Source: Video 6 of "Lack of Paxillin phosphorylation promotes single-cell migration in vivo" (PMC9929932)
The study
The authors transplant zebrafish melanoma (ZMEL) cells into the hindbrain ventricle of 2-day-old zebrafish larvae, film cells that have spread to the skin, and compare their focal adhesions (structures linking the cell to the extracellular matrix) with those of the same cells in culture dishes.

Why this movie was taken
It is the in vivo example for the focal adhesion lifetime measurements; Video 5 is the culture-dish counterpart. The ZMEL cell expresses zebrafish Paxillin, a core focal adhesion protein, tagged with EGFP (shown in grey; brighter means more Paxillin-EGFP). The red circle appears to mark the single Paxillin-positive punctum being followed. Single panel; maximum intensity projection of confocal z-slices at the cell's ventral surface, the side facing the matrix. Spinning disc confocal, live anaesthetised larva, 28.5°C. The caption gives one image every 20 s for 1 h, played at 7 fps; this file has only 42 frames and no printed clock, so the span shown is unsure. Scale bar 10 µm.

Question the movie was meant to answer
How does the Paxillin signal at one individual punctum behave over time in a cell inside the living larva?

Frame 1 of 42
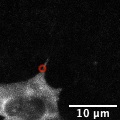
A melanoma cell that has spread to the larval skin is gripping its surroundings through integrin-based adhesions, and Paxillin-EGFP reports where those might form. Paxillin is a cytoplasmic scaffold: from work in other cells, it is recruited to the tails of clustered integrins, where it helps link matrix to actin and recruits signalling proteins such as FAK. It exchanges continually with a soluble pool, so a punctum brightens when recruitment outpaces loss and fades as the adhesion disassembles. The experiment follows one site to ask how long Paxillin stays concentrated there in living tissue, where the matrix is softer and less flat than a dish.

At the start, much of the cell's Paxillin appears to be in the soluble pool: signal fills the cytoplasm and is weaker in the large oval that is probably the nucleus. The cell draws out into a tapered corner tipped by a process about 2–3 µm long, and a smaller spiky corner lies farther along its margin. The inward-curving edges between corners suggest contractile tension held at anchored points, though no force is measured here. The tracked site lies where the taper narrows into the process, but no distinct Paxillin punctum stands out there yet; the marker itself hides part of it.

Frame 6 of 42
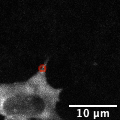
The cell keeps hold of its tapered corner while the cytoplasm behind it rearranges, so the anchor point looks steadier than the body. The thin process still leaves the corner at the same place and angle, with about the same length and amount of signal beyond the site. Behind it, the taper fills out and carries Paxillin right up to the tracked site, probably as cytoplasm flows into the corner. The second corner also stays put, as does the margin just below it; the margin 4–5 µm farther along draws in by roughly 0.7 µm, and the edge of the probable nucleus already shifts a few tenths of a micrometre the same way. This fits cortical contraction between fixed points, although slow cell movement could do the same.

At the tracked site, slightly more Paxillin shows at the base of the process. This could be early recruitment to clustered integrins, but a thicker layer of cytoplasm carrying soluble Paxillin would look similar. A real adhesion should become a compact spot brighter than the cytoplasm around it, and none is clear yet.

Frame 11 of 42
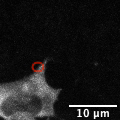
The cell body is pulling away from its anchored corners. The probable nucleus slides about half a micrometre away from the second corner, mostly early in the interval; the margin below that corner follows later, drawing in by about half a micrometre, while the corner's tip barely moves. A body that travels while its tips lag fits contraction against attached points, although the maintained contacts, not measured force, are the evidence here.

At the tracked corner, the neck has broadened on the side facing the body's movement. The process still leaves the same corner, but it now stands steeper and looks bent near its end, as if its base has shifted more than its tip. Paxillin at that base rises by about 40% relative to the cell body, from roughly 0.7 times the neck cytoplasm behind it to about the same level, though it has no compact outline yet. Recruitment to integrins may therefore have begun, but cytoplasm spreading into the widened neck explains a patch no brighter than the neck equally well. The larger marker partly encloses dark background, so its size alone does not show adhesion growth.

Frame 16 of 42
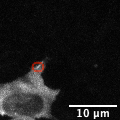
Paxillin is now concentrating into a compact structure at the tracked site, the first good evidence of an adhesion assembling there. The diffuse signal at the base of the process sharpens step by step into a streak about 1 µm long, brighter than the cytoplasm of the neck just behind it. Cytoplasm filling the corner should be broad and even, so local recruitment, probably to clustered integrins, has become the better explanation, although a fold or a thin actin-rich ridge could still contribute.

The streak points along the process, as expected if actin pulls along that axis; in cultured cells, adhesions lengthen along the direction of tension. Its signal also lies more than half a micrometre to one side of the earlier patch, following the neck, so the adhesion may be sliding or new Paxillin may be joining on that side. Meanwhile the neck narrows into a stalk as cytoplasm thins along one flank, and the second corner retracts slightly as the margin below it draws in further.

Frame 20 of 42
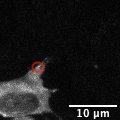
The adhesion at the tracked site holds its place while the cell body moves on, as expected of Paxillin coupled to the matrix. The probable nucleus slides about another 1 µm away from the corners, yet the streak keeps roughly its length and position and stays brighter than the neck cytoplasm. This weakens the idea of a fold carried along by the body and suggests the earlier sideways shift has stopped. Its small changes in brightness are no larger than frame-to-frame flicker, so recruitment and loss may be near balance.

The second corner changes more. Cytoplasm withdraws from its base, turning the broad wedge into a thin spike with a compact Paxillin-rich spot near its end, while the tip retreats only about half a micrometre. That spot could be an adhesion resisting retraction, though membrane and cytoplasm gathered in the spike might also brighten it. Below, the margin tapers into a fine strand, probably a retraction fibre left as the body withdraws.

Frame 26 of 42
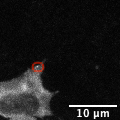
The adhesion at the tracked site outlasts the process beyond it, but its Paxillin now falls for the first time. The streak keeps its peak brightness for the first half of the interval, then drops by about a fifth relative to the cell body in one step and recovers only partly, while the neck cytoplasm and the cell as a whole keep their brightness. Loss may therefore have begun to exceed recruitment, although a focus shift confined to the tip cannot be excluded. Meanwhile the process thins and its visible tip draws back about 1 µm; an adhesion that stays put while membrane ahead withdraws fits matrix anchorage. In the last image the outer part of the streak has faded and a rounder spot remains, a shape change too brief to interpret.

The body's retreat has largely paused: the probable nucleus hardly moves sideways, and cytoplasm refills the stalk into a broad cone and the base of the second corner. The compact spot there dims although its spike remains, so that candidate adhesion was probably shorter-lived, or the spike thinned. In the cone, a round Paxillin-poor area appears, possibly a vesicle or other organelle excluding Paxillin, with a bright cytoplasmic patch beside it; this patch lies away from the cell edge, so it is not clearly an adhesion.

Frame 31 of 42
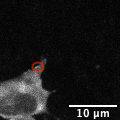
The tracked adhesion persists, and its elongated Paxillin streak returns within a frame, so the rounder spot at the last note was probably flicker. The streak then tilts to lie more across the process and dims at every step, by about a fifth relative to the cell body, while the neck cytoplasm behind it falls much less. By the end it is no brighter than that neck. Paxillin is probably leaving the site slowly, with some change of focus or tilt as the alternative.

Beyond the streak, the process widens into a faint lobe that brightens steadily, so the membrane is probably protruding again past a site that stays put. The body resumes its retreat: the lower margin withdraws about 0.8 µm from its fine strands, which are probably retraction fibres, and the second corner's spike recedes somewhat less. Paxillin signal builds up between the probable nucleus and that margin; cytoplasm thickening as the edge contracts explains this at least as well as a new adhesion.

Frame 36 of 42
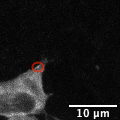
The tracked adhesion is still engaged, but with less Paxillin than at its peak. Its streak dips until it is hardly distinguishable from the neck, then recovers to about its level at the last note, still roughly a quarter below its brightest. The recovery shows that recruitment continues, so the earlier dimming looks like slow, uneven loss rather than abrupt disassembly. The streak has also swung back toward the axis of the process, which fits tension realigning along it, although a shift of a few pixels in so small a structure is weak evidence. Beyond it, the lobe spreads and thins while a very faint, fine extension appears on its side facing away from the body, so the protrusion seems to be changing direction rather than collapsing.

The second corner gives way instead. Its spike retreats steadily by about 1 µm, and the small bright spot briefly at its tip does not hold it, so any attachment there is probably slipping or releasing. The margin between the two corners straightens, as expected if the cortex stays taut while one anchor holds better than the other.

Inside, both bright cytoplasmic patches fade and spread around the probable nucleus, and the Paxillin-poor area elongates. This favours redistributing cytoplasm over adhesions for those patches.

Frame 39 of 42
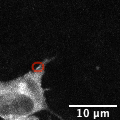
The tracked adhesion is still holding, at the base of a process that is clearly growing again. Its Paxillin streak looks rounder for a frame, then sharp. The last image is brighter throughout by about a quarter, background included; relative to the cell body the streak is slightly dimmer than before and does not exceed the neck, so its apparent strength there is not new recruitment. The process now reaches over 2 µm beyond the site as a thin extension, longer than before even after allowing for that brightness, and it points more away from the body than the earlier lobe. The membrane therefore probes in a new direction from the same held corner.

The second corner has lost its role as an anchor. Its spike shifts about 1 µm along the margin toward the tracked site and draws inward, leaving a small protrusion on a straighter edge. Below it, cytoplasm now tapers into the long strand, so tension may have passed to that attachment.

The probable nucleus moves about half a micrometre farther from the tracked corner, while Paxillin brightens again in the patch beside it, already before the bright image. Its return away from the edge still fits locally thicker cytoplasm better than an adhesion, though Paxillin on an internal structure is possible.

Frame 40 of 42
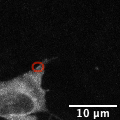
The tracked adhesion keeps its place and orientation, but Paxillin there is now at its lowest since the streak formed, about four-fifths of the neck cytoplasm just behind it. The cytoplasm, background and isolated spot outside the cell all dim together because the whole image returns to its usual brightness after one unusually bright one, so most of the raw drop is not biological. Relative to the cell body, the streak loses only about a tenth in this step, within frame-to-frame flicker. Paxillin may still be leaving gradually, but one step cannot show it. The process still reaches about as far beyond the site, so the corner has not let go.

The bright patch beside the probable nucleus fades more than its surroundings, leaving a diffuse band along a more clearly outlined nucleus. A change this fast fits shifting cytoplasm or a different optical section better than turnover of a stable adhesion. The second corner's small protrusion looks shorter, consistent with its lost anchoring role, though its thin tip may simply have dimmed too.

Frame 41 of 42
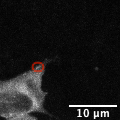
The tracked adhesion still holds, with a small rebound. Its Paxillin streak keeps its place and brightens slightly relative to the cell body, to about nine-tenths of the neck cytoplasm. The further drop that would have indicated final disassembly has not come, but the rebound is within flicker and leaves the site well below its peak. The process beyond keeps its reach, while its base fades and its outer part becomes broader and more diffuse. The isolated spot outside the cell does not dim, so a general loss of brightness does not explain this; the process may be thinning at its base, or leaving focus there.

The body hardly moves in this step: the margin below the second corner draws in by no more than about 0.3 µm, and the edge of the probable nucleus stays within a tenth of a micrometre. The corner's thin protrusion gives way to a short, pointed wedge, as expected where little attachment resists the cortex, while cytoplasm still tapers into the long strand below.

Paxillin brightens again along the nucleus, and the Paxillin-poor area beside it becomes clearer. Such quick reversal favours shifting cytoplasm or optical section over adhesion turnover.

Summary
The cell appears to hold tapered corners against a contracting body, with integrin-based adhesions recruiting Paxillin from the cytoplasm where it grips the matrix. The 42 frames hold only 28 different images, the rest being repeats. At 20 s per image the film spans 9 min; if it covers the full hour, images are about 2.2 min apart. In frames 1–11 (0–2 min at 20 s), the probable nucleus and cytoplasm begin sliding away from the corners, and the tracked site holds only diffuse Paxillin. By frame 16 (3 min), Paxillin has concentrated there into a streak about 1 µm long, aligned with the thin process. The streak stays nearly in place through frame 41 (9 min), while the probable nucleus retreats about 2 µm further; one isolated spot outside the cell drifts about 1 µm over the film, so its hold on the tissue itself is not certain. The process beyond it fades by frame 26, widens into a lobe and extends in a new direction by frame 39. The second corner thins into a spike by frame 20 (4 min) and gives way by frame 39 (8 min 20 s), leaving a long strand below it. Uneven anchorage under contraction explains this best, though force was not measured.

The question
The movie answers partly. At this punctum Paxillin rises from a diffuse signal (frames 7–11) to a compact streak by frame 16, stays near its peak, about 1.6 times the cell-body signal, through frame 23, then declines unevenly: to about 1.3 over frames 24–31, 1.1 over frames 33–37 and just under 1.1 over frames 39–41. The neck cytoplasm falls much less, from about 1.4 to 1.25, so general dimming does not explain it, though focus at the tip could contribute. Frame 39 is bright throughout the image and is not a recovery. The streak is still visible at the end, so the movie gives a minimum lifetime for one punctum: 18 image intervals, about 6 min at 20 s or 40 min if the film spans an hour. In the dish counterpart (Video 5), the tracked punctum rises to a similar 1.8 times its cell body and fades below that cell body's level within 18 images; one punctum each cannot rank the lifetimes.

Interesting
1. Two corners of one cell behave differently: the one with a persistent Paxillin streak holds, while the other, with only a brief spot, retreats about 3 µm. The tracked corner also still holds after its Paxillin has declined, so adhesion persistence may decide which corner releases more than peak Paxillin does. Confidence is moderate, from one cell. Laser-cutting the tracked corner, or imaging a tension sensor, would test it.

2. The process fades (frame 26), returns as a lobe (frame 31) and regrows as a thin extension in a new direction (frames 36–40) beyond the same streak, so a stable adhesion may serve as a base for repeated probing. Confidence is moderate for the regrowth, which outlasts the one bright image, and low for its dependence on the adhesion. A membrane marker with an actin reporter in full z-stacks would separate regrowth from refocusing.

3. Paxillin repeatedly brightens beside the probable nucleus, near a Paxillin-poor area (frames 24–30, 37–39 and 41). This is probably thicker cytoplasm around an organelle, though Paxillin on an internal structure is possible. Confidence in any specific recruitment is low. A free fluorescent protein should brighten equally if thickness is the cause; organelle markers would identify the Paxillin-poor area.

